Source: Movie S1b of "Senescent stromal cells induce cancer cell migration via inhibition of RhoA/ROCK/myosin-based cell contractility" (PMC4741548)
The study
The authors make human fibroblasts senescent with bleomycin, collect the serum-free medium they condition over 24 h (Sen CM, containing secreted factors such as IL-6 and IL-8), put it on human breast cancer cells, and examine cell shape, movement, cytoskeleton and traction forces.

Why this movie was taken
It is the low-magnification view of T47D cells, an epithelial breast cancer line regarded as non-motile, in Sen CM; a companion movie shows fresh medium (FM). The standard Sen CM comes from WI-38 lung fibroblasts. Single-panel, label-free, greyscale phase contrast, with no fluorescent marker. A white scale bar is at lower left, its length not printed. There is no clock. The methods give a 10x objective and one image per 15 min for 36 h for cell tracking, but this file has 302 frames, so its interval, duration and start relative to medium addition are unsure.

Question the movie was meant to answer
Do the shape, spreading, cell-cell contact and position of T47D cells change over time in this medium, and if so, how and in which cells?

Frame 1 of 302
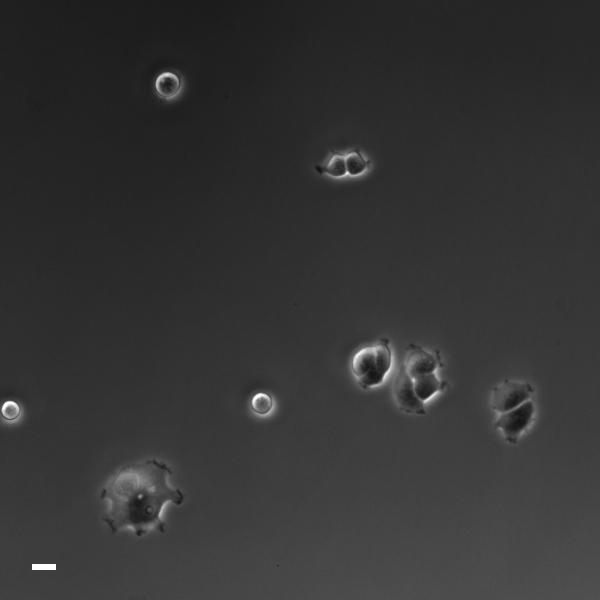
T47D cells are luminal epithelial breast cancer cells. They normally hold together through E-cadherin junctions backed by cortical actin, and grip the dish through integrin adhesions. Their shape reflects the balance between contractile tension, cell-cell adhesion and actin-driven protrusion. Secreted factors from senescent fibroblasts, including IL-6 and IL-8, could shift that balance toward protrusion and weaker junctions, so the movie asks whether these normally non-motile cells spread, separate or move.

At this point most cells sit in compact islands of two or three, pressed together along smooth, bright-edged boundaries, which suggests intact cohesion. The islands differ in spreading: the upper pair and the leftmost island of the close-up are still tall and strongly haloed, while the pair at far right is flatter, with a thin margin. Short, dark, ruffle-like tips mark the free edges, so protrusion is already possible, but no cell has an obvious single leading edge. One large, well-spread cell, or possibly a tight pair, has inward-curving edges between its tips, as expected when contractile cortex is strung between discrete adhesions. Three isolated cells are round and refractile, so poorly attached, mitotic or dying; one frame cannot decide. Without knowing when medium was added, I cannot treat this as an untreated baseline.

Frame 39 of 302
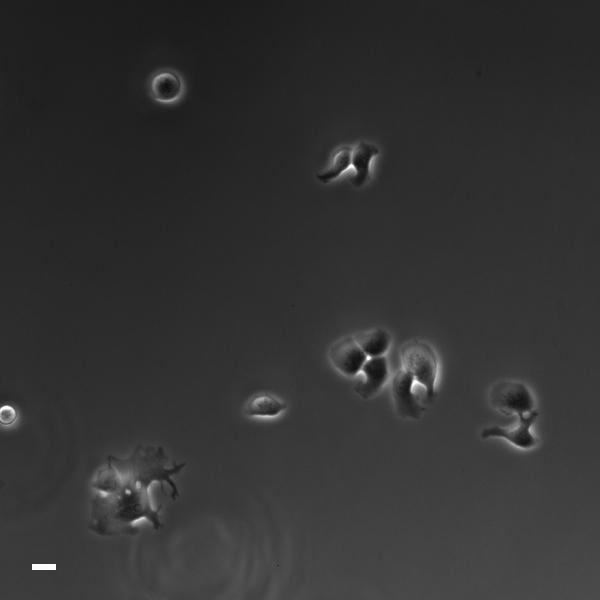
The cells are shifting from tall, cohesive islands toward flat, polarised cells that pull on their contacts. In the far-right pair, the broad shared boundary bows and shrinks by about frame 20, then persists as a thin bridge while the lower cell draws out a long arm and the upper one flattens. Opposed traction, weakened E-cadherin adhesion, or both could do this; phase contrast cannot separate them. The leftmost cluster flattens into three distinct cells around a small gap, still touching, and its neighbour gains a fan-like margin as a gap opens inside it. Such broad margins suggest Arp2/3-driven lamellipodia. The upper pair elongates but stays joined.

The large spread cell or pair advances a sheet early, then its edge breaks into branched arms between deepening concavities, probably as protrusion and retraction compete. The central round cell attaches and becomes spindle-shaped late, so it was not dying; the other two stay round. Bodies have moved little, so this is mainly spreading and remodelling. Without the FM movie, I cannot credit Sen CM.

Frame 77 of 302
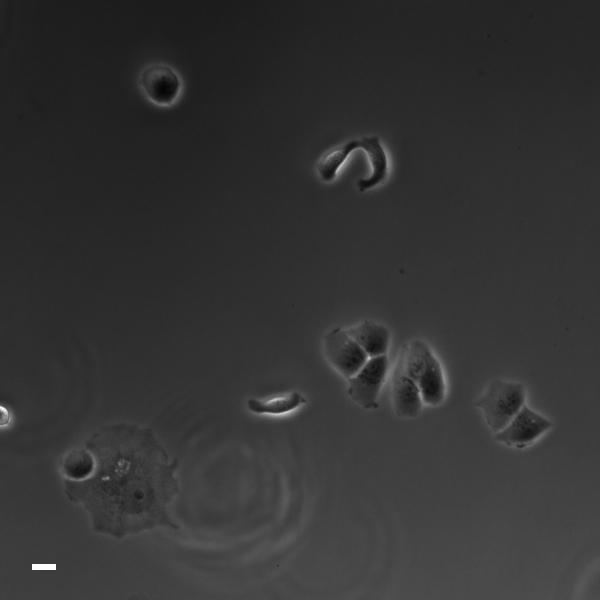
Most of these cells now spread and rebuild their contacts rather than scatter. In the far-right pair, the long-armed cell curls against its neighbour, and the thin bridge becomes a broad, straight boundary. The three-cell cluster seals its gap by about frame 58, while its neighbour closes its own later, mostly after frame 71. Lamellipodia probably bring the membranes together, then E-cadherin contacts extend and tension straightens them. This corrects my earlier suggestion of progressive loosening: those gaps were reversible, so adhesion remained competent.

The upper pair does the opposite, arching apart until only a narrow link remains. The large spread cell fills the concavities between its arms, forming a thin, nearly continuous sheet; protrusion now outpaces retraction. A distinct smaller cell rounds at its edge, supporting the pair reading; it may be entering mitosis or losing adhesion. The central cell lengthens into a crescent, and the upper-left round cell begins flattening late, so it too is viable. Net displacement remains small.

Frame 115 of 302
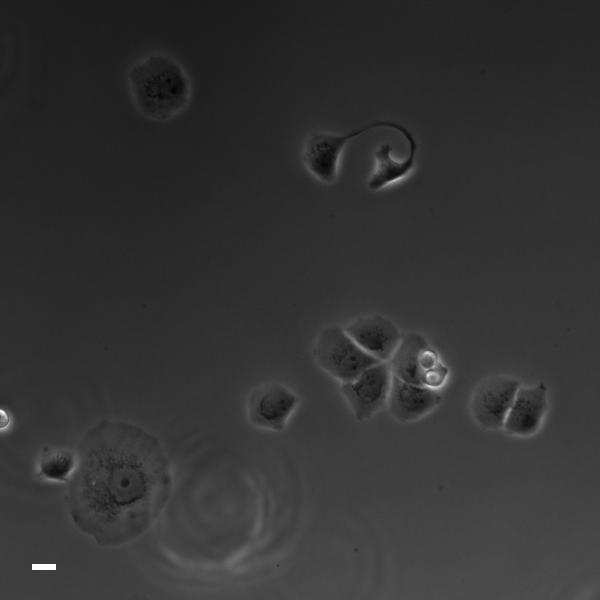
Spreading and cohesion now dominate, and the merged island's outer cell divides. The two neighbouring islands meet by about frame 83 and widen the contact into long, straight boundaries, probably as overlapping lamellipodia seed new E-cadherin junctions. The upper-left round cell and the central crescent both flatten into broad polygons. The large cell smooths into a disc as its arms disappear, suggesting more uniform protrusion around its edge. Its rounded neighbour respreads without visibly dividing, making mitosis unlikely there. The far-right pair pivots while keeping its boundary; one of its cells notches its free edge at frames 111-112 and closes the notch by about 114.

The upper pair is the exception: one cell body shifts to the far end of its arc by about frame 109, drawing the link into a thin tether. Its lasting curve suggests the tether is anchored to the dish rather than pulled taut between the cells.

The island's outer cell is still spread at frame 111, retracts at 112, is a single refractile ball at 113-114, and is two similar spheres at 115. One cell rounding up and then splitting into two equal halves is the sequence expected of mitosis and cytokinesis; apoptotic blebbing would more likely give uneven fragments.

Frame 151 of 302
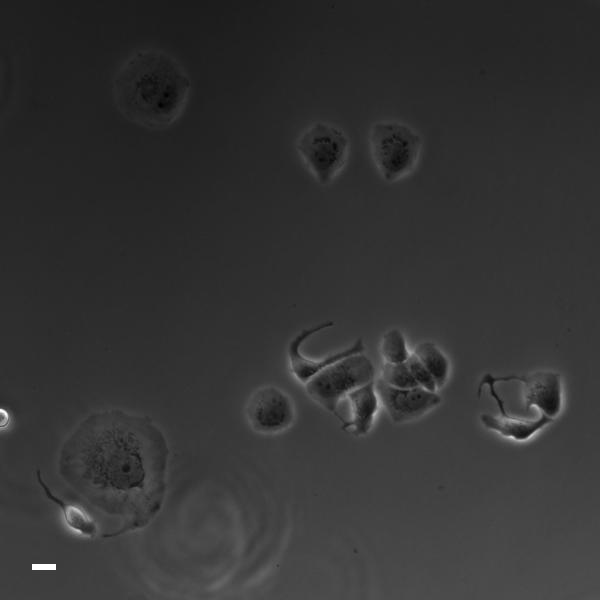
Cohesion now gives way to repeated, local collapse and respreading, while proliferation continues. The two new spheres in the merged island flatten from frame 116 and are spread by 121-127, completing the division. Another cell there rounds at frame 145, is drawn into two halves joined at a waist by 148, and leaves two narrow cells by 150-151, very probably a second division, although neighbours partly hide the furrow.

The merged island parts again along its new junction. Its top cell hollows into a crescent from about frame 117 and a lower cell by 125, leaving curved arms, probably because contractility retracts lamella between persistent adhesions. The far-right pair shows that this is reversible: its left cell collapses by 127, refills into a straight boundary by 139, then collapses into branched arms from 145.

The upper pair's tether lets go of one cell between frames 117 and 119 and is absorbed by the other by about 123-125; its curve outlasts the release, as expected if it was stuck to the dish. Both cells then flatten separately.

The small cell beside the large one becomes a tailed spindle and travels along its margin. As it does, the large cell hollows for the first time: rounded gaps open in the nearby lamella by 139, leave an arc along the old perimeter by 142, and mostly refill by 151. This is possibly a contact response. The spindle is the clearest mover so far.

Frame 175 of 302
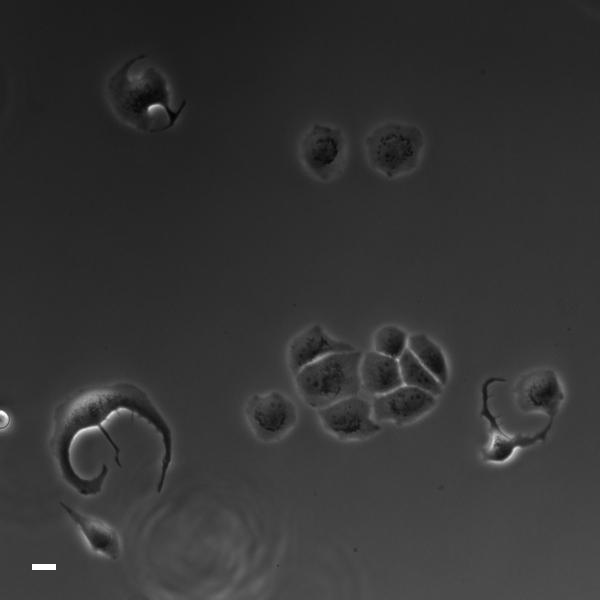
The two isolated, well-spread cells lose their symmetry abruptly, while the merged island restores its cohesion. The large disc-shaped cell, which had refilled its first hollow, notches again by frame 163 and this time hollows into a thick crescent with trailing arms and a thin retraction fibre, while its opposite margin advances slightly. Actomyosin contraction probably tears the lamella back between persistent adhesions, shifting the cell body toward the intact front. The upper-left disc notches at frame 164, loses most of its lamella by 165-167, and largely refills by 175, although a new hollow opens on another flank from 171. It has no neighbour, so contact is not required for collapse; my earlier contact-response idea for the large cell is weakened.

In the island, the crescent cells refill and the halves rejoin along straight boundaries. The daughters there widen. Adhesion therefore remains competent, yet the far-right pair stretches to a thin link as its lower cell compacts, and the upper pair stays separate. The small spindle creeps onward, its tail following and its body flattening, so it truly translocates.

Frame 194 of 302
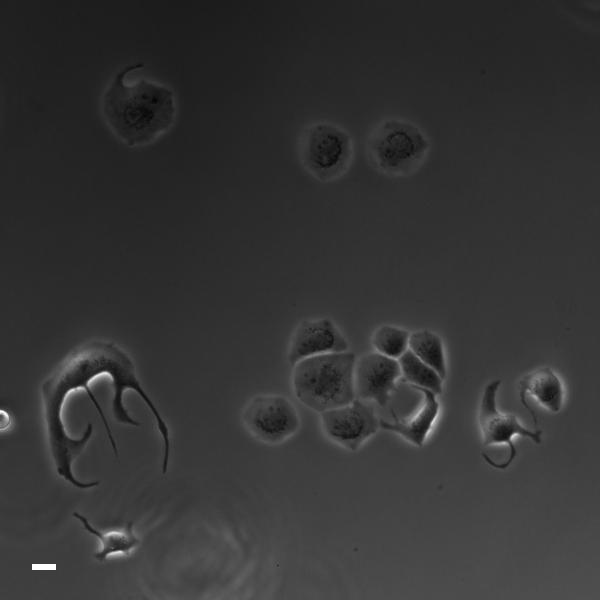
The large crescent cell now moves its body away from its old adhesions, going through another round of spreading and collapse. Its outer front advances steadily while the flanks of its hollow partly refill by frame 185. From frame 188 those new lamellae hollow out again, leaving hooked side branches on both arms. The central retraction fibre lengthens because its tip stays nearly put while its base moves with the body, so this is real translocation. Probably the front keeps protruding while actomyosin strips the rear from persistent adhesions.

The upper-left cell cycles faster: it hollows on one flank by frame 179, refills it by about 183, collapses by 185 on the side that failed first, then recovers to a disc with one arm. Its collapse site is not fixed, but the same side can fail twice. In the island, the lower-right cell hollows beside its neighbours from frame 181 but stays attached at its arms. The far-right pair keeps at most a fine strand. The small spindle contracts into a short, branched body and creeps only slightly; the separated upper pair barely changes, showing that collapse is not synchronised across the field.

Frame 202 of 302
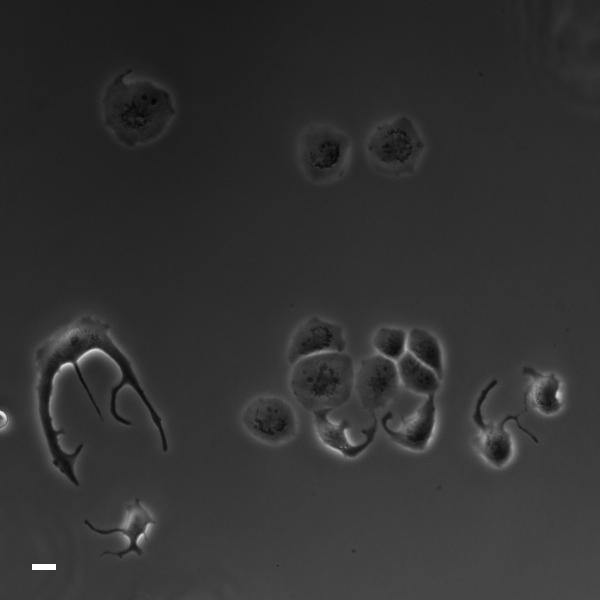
The large crescent cell keeps migrating, and its rear now begins to let go. Its front ruffles and advances steadily, while the hooked tip of one arm is withdrawn by frame 197 and the other arm's tip recoils gradually. The central retraction fibre shortens as its far tip follows the body. I said that tip stayed put; its anchor has now probably slipped or detached, so rear release is finally joining frontal protrusion.

The small cell repolarises, spreading a ruffled front and shifting its body away from two trailing tails.

In the island, the lower-middle cell collapses abruptly between frames 195 and 197, hollowing toward its neighbours. It and the already hollow lower-right cell end up as facing crescents whose arms have parted, though each still touches the cell above. Contraction probably exceeds local adhesion there.

In the far-right pair, the lower cell's body compacts and moves into its former hooked arm, stretching the opposite arm thin. The upper cell also hollows. The upper-left cell reabsorbs most of its arm.

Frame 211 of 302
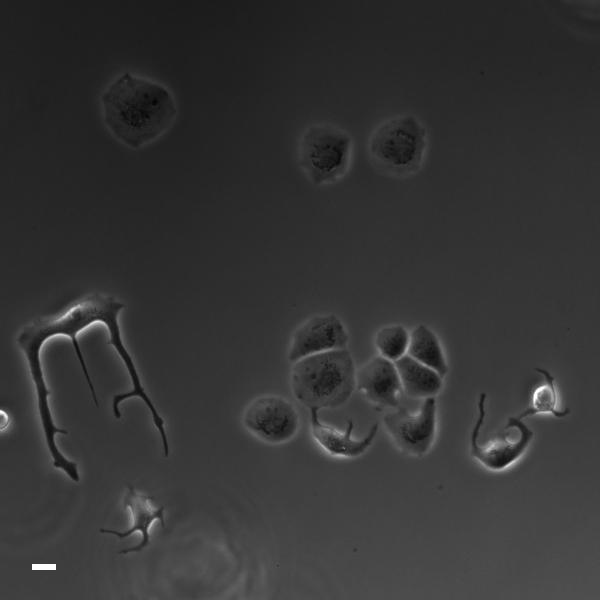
The large crescent cell keeps crawling, but it tows a rear that releases only partly. Its body moves roughly one scale-bar length, while the tips of both long arms barely shift. Its front divides into two ruffling corner lobes by about frame 207, widening the body and probably reflecting competing protrusion sites. I overstated rear release: the central fibre's tip creeps forward, but its base moves faster, so the fibre lengthens again. The arms' side hooks shorten, so smaller attachments do yield.

The small cell advances behind a ruffled front and draws both tails after it, showing more complete rear release.

In the far-right pair, the upper cell collapses around frame 205 into a refractile body with thin processes, while the lower re-expands into a broad crescent. Their extensions meet or nearly meet, but phase contrast cannot show an adherens junction. In the island, the lower-right cell largely refills, while its lower-middle neighbour stays hollow. The upper-left cell absorbs its last arm, again showing that collapse is reversible.

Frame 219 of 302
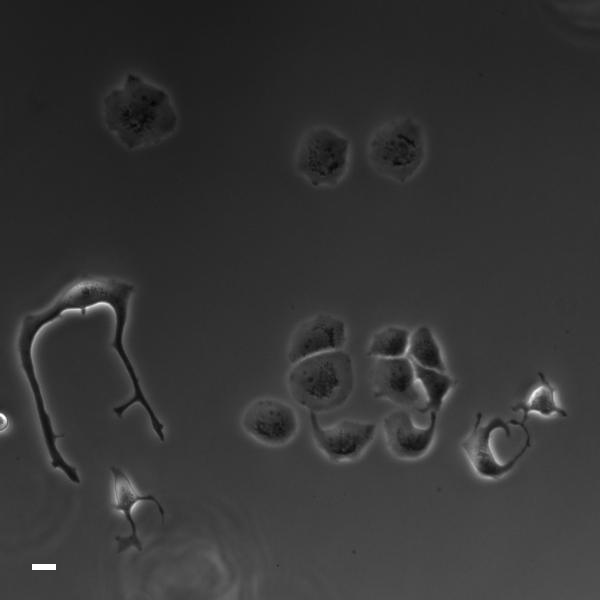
The large crescent cell finally frees part of its rear. Its central fibre stays long and straight through frame 216, is already short and kinked at 217, is a stub by 218 and is almost absorbed by 219. This abrupt recoil suggests that a tensed fibre lost its last adhesion; a break is less likely, as no anchored remnant is visible. The two hollows merge into one arch while the front keeps advancing. One arm's tip shortens slightly, but the other's stays put, so release is still piecemeal.

The small cell withdraws one tail, narrows its front and moves on, while another tail ends in a small fan.

In the island, collapse passes between cells: the left-middle cell of the right half hollows from about frame 212 and refills by 218, as its inner neighbour and the lower-right cell hollow. Tension shared through junctions could link them, though coincidence is possible. Lower-middle refills.

In the far-right pair, the upper cell stays compact and refractile and at most begins to flatten, so whether it survives is still open, while the lower cell curls into a near-ring.

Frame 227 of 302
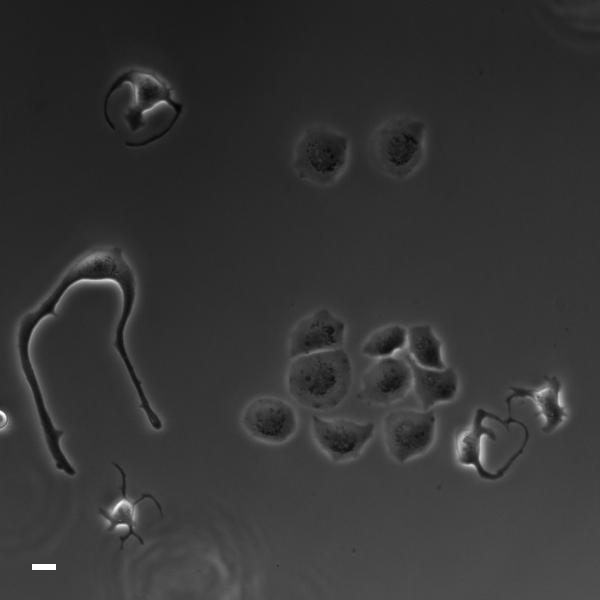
The upper-left cell undergoes another deep collapse, comparable to its first, with its lamella failing from the edge inward. It is essentially an intact disc at frame 220, with only a bright point at its edge by 221; one notch opens by 222 and a second by 223. Both deepen until, by 225-226, thin arcs along the old perimeter and a central stalk frame two hollows, changing little at 227. Contraction has probably pulled the membrane in faster than peripheral adhesions, and the actin bundles between them, could let go.

The large crescent cell advances about one scale-bar length. It absorbs the last of its central fibre, and its corner lobes resolve into one rounded front, suggesting one protrusion site has won. One arm's side hook disappears between frames 224 and 226, and both arm tips recoil slightly.

The small cell instead loses polarity: its front thins to a process and its body draws back among its tails.

The hollow island cells refill, as a small gap opens beside an upper cell. In the far-right pair, the upper cell spreads from its compact state, so its collapse was not death, while the lower compacts.

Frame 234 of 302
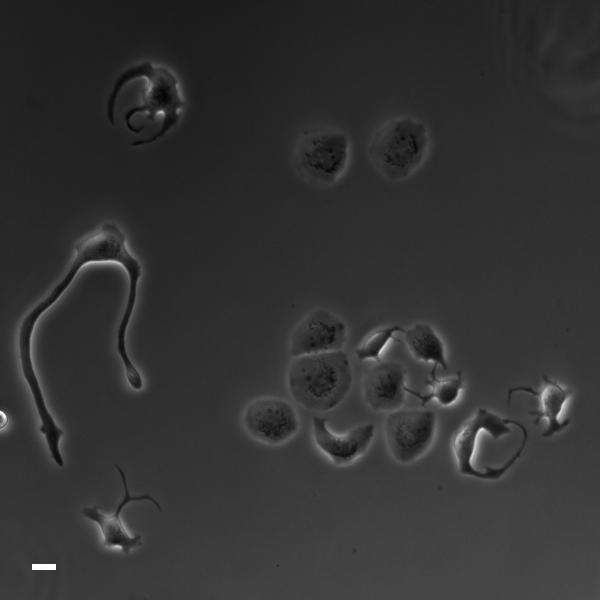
The merged island's right half loses cohesion through successive contractions. The small gap present at frame 227 widens as the upper inner cell hollows, clearly by 231. The cell at the right edge then pulls away, hollowing at 231-232 and rounding into a refractile body with branched processes by 234, while thin arms still bridge to neighbours. Losing one cell's counter-pull could destabilise the next, but the lower-middle cell hollows from 229-230, before the right-edge cell and apart from this group, so tension transfer cannot explain every collapse. Earlier recoveries make death premature to call.

The large cell finally shortens one long arm: its tip recoils steadily from frame 229, farther than the ruffling body advances, suggesting that adhesions slip rather than fail all at once. The other arm tip yields less.

The upper-left cell refills one hollow as its stalk curls into a hook; the other hollow persists. The small cell repolarises away from its tails, whose bases now share one stalk. In the far-right pair, the lower cell thickens and the last apparent link opens.

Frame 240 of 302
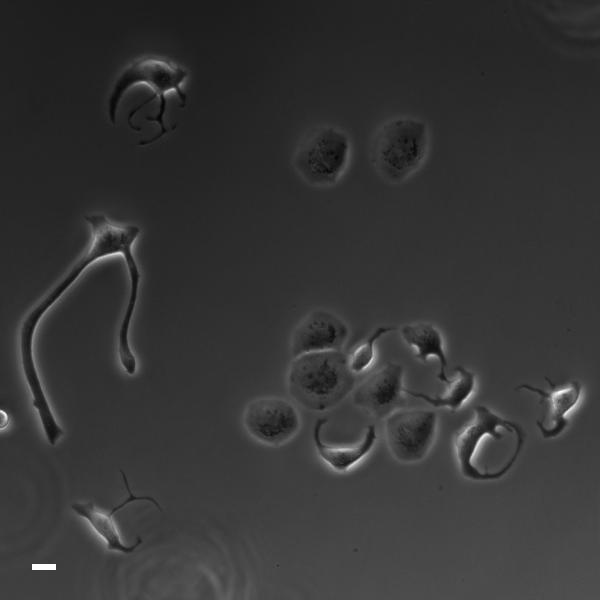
The island's right half keeps remodelling, with one cell now filling space another has vacated. The upper inner cell contracts into a small refractile spindle whose tail draws away from the upper-right cell by frame 240. From frame 235 the flat central cell spreads a thin lamella into that opening and by 239–240 meets the large cell of the left half, probably because a freed edge permits Rac-driven protrusion. The right-edge cell trades its many processes for a broad outer margin and shifts outward while still tethered, so its collapse was not death. The lower-middle cell thins into a deeper crescent.

The large cell draws in both arm tips, faster than its body advances, while its front splits into two horns; I called one site the winner too soon.

The upper-left cell loses its remaining lower lamella, leaving branched fibres as its body moves away, resembling the large cell's earlier symmetry breaking. The small cell narrows to a spindle, its forked tail still anchored. The separated upper pair stays quiet.

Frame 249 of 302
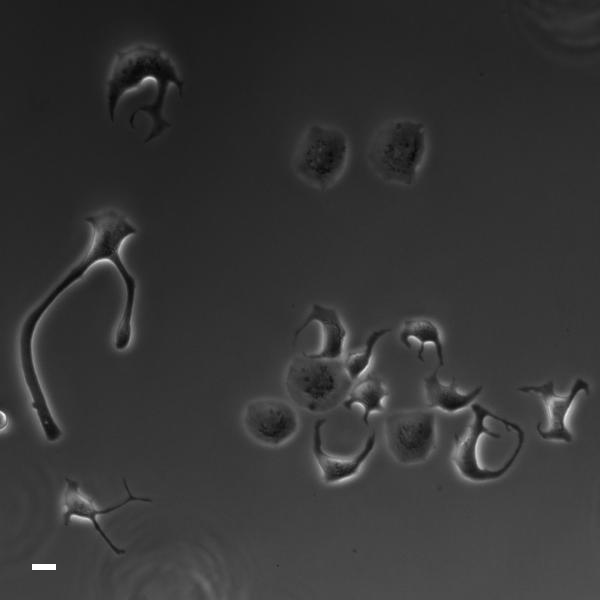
The island's flat central cell gives up the space it had just filled. Its new lamella withdraws by frame 243, a hollow opens by 245, and by 249 it is a compact, refractile, spiky body. That advance was transient, probably because contraction overcame young adhesions. Its thin link to the right-edge cell lasts to 247 and is gone by 249, while the right-edge cell respreads, as if released from a pull, though cause and effect are unclear.

The top cell of the left half collapses abruptly after 247, leaving a fine arc along its old perimeter. The large cell below it stays flat, so collapse does not simply pass from cell to cell. The compact cell beyond the near-ring also recovers, spreading with concave edges.

The large crescent cell fills its front between the horns as its shorter arm recoils about one scale-bar length; the longer arm's tip barely moves. The upper-left cell advances a broad front as its central stalk thickens and side fibres shorten. The small cell spreads a new front away from its persistent tails.

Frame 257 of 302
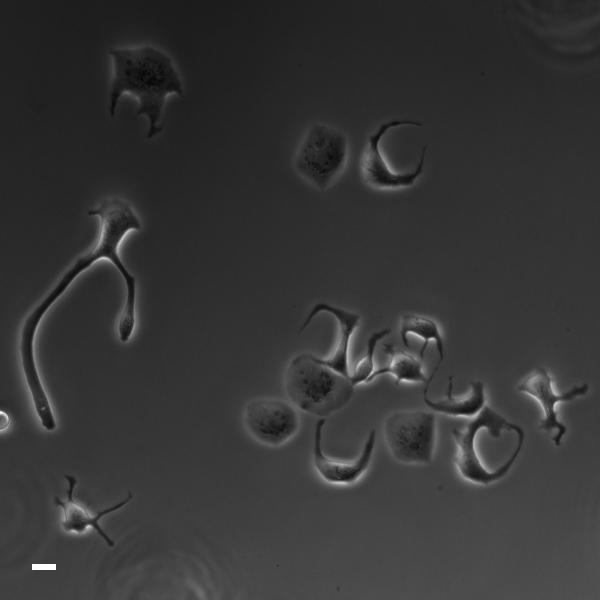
Even the quietest cells prove able to collapse. The right cell of the separated upper pair, flat for over 100 frames, opens a small round hollow near its outer edge by frame 252. The hollow expands fast until 256, leaving a crescent with thin arms along the old perimeter. Its neighbour stays flat, so the trigger was probably local, perhaps failure of a few edge adhesions under cortical tension.

The upper-left cell does the reverse, refilling into a broad polygon mostly by 254.

In the island, the compact central cell moves its body more than a scale-bar length from the large flat cell, trailing a tail anchored beside it. The right-edge cell hollows by 252 and draws outward, leaving a thin strand toward the upper-right cell. Its respreading was short-lived, which weakens my idea that release from the central cell's pull let it recover.

The large crescent cell advances, and its longer arm's tip finally recoils about half a scale bar. The small cell's new front shrinks to processes while its tails shorten.

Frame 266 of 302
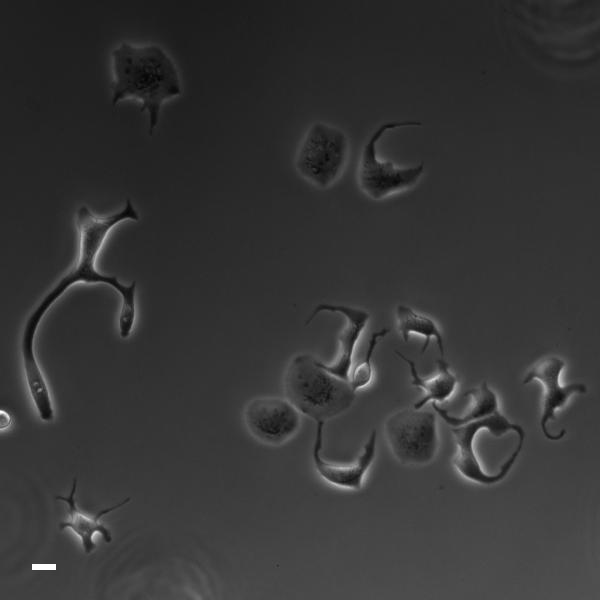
The large crescent cell's migration stalls as its leading lamella fails. Its front is still a continuous fan at frame 261, but by 265 the edge has hollowed between two horns and the body has shifted back toward the longer arm. The shorter arm now bends at a point that stays in place, suggesting an adhesion along its length as well as at its tip. Probably contraction now strips the front while the rear still grips, so polarity must be rebuilt repeatedly.

In the island, the compact central cell exchanges neighbours. It widens by frame 259, frees its tail beside the large flat cell by 263, and shifts more than a scale-bar length toward the right-edge cell. That cell's strand to the upper-right cell is gone by 259, and its hollow partly fills. Whether the two form a junction is unclear.

The newly collapsed cell of the upper pair begins refilling from its lower arm by 263–265, so it too recovers. The far-right cell spreads a front away from a curling tail.

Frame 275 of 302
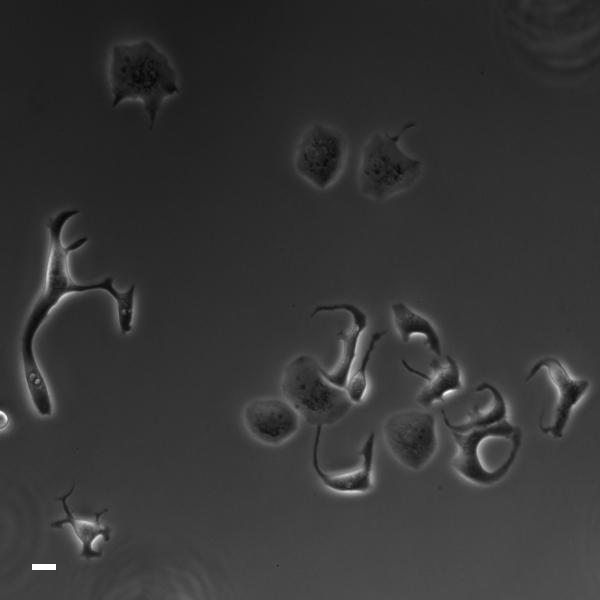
The large crescent cell gives up its front and draws back toward its longer trailing arm. The front horn on the shorter-arm side thins to a straight fibre by frame 271, then recoils to a stub between 273 and 275, as expected when a tensed process loses its last adhesion. The other horn persists as a narrow, curved claw, but the body moves away from it, shifting more than a scale-bar length toward the longer arm, while both arm tips hardly move. The shorter arm's base is stretched thin but its bend stays put, supporting an adhesion there. What looked like a stall is therefore the start of a reversal, probably because the old rear still grips while the front's adhesions fail. Two clear spots in the longer arm's end enlarge slightly.

The collapsed cell of the upper pair refills most of its hollow, mainly from 271 to 275, though a small concavity with an arm at its rim remains.

In the island, the compact central cell broadens beneath the upper-right cell, whose tail now reaches it, though a junction cannot be shown. The right-edge cell instead hollows into a hooked crescent. The small cell withdraws one long process.

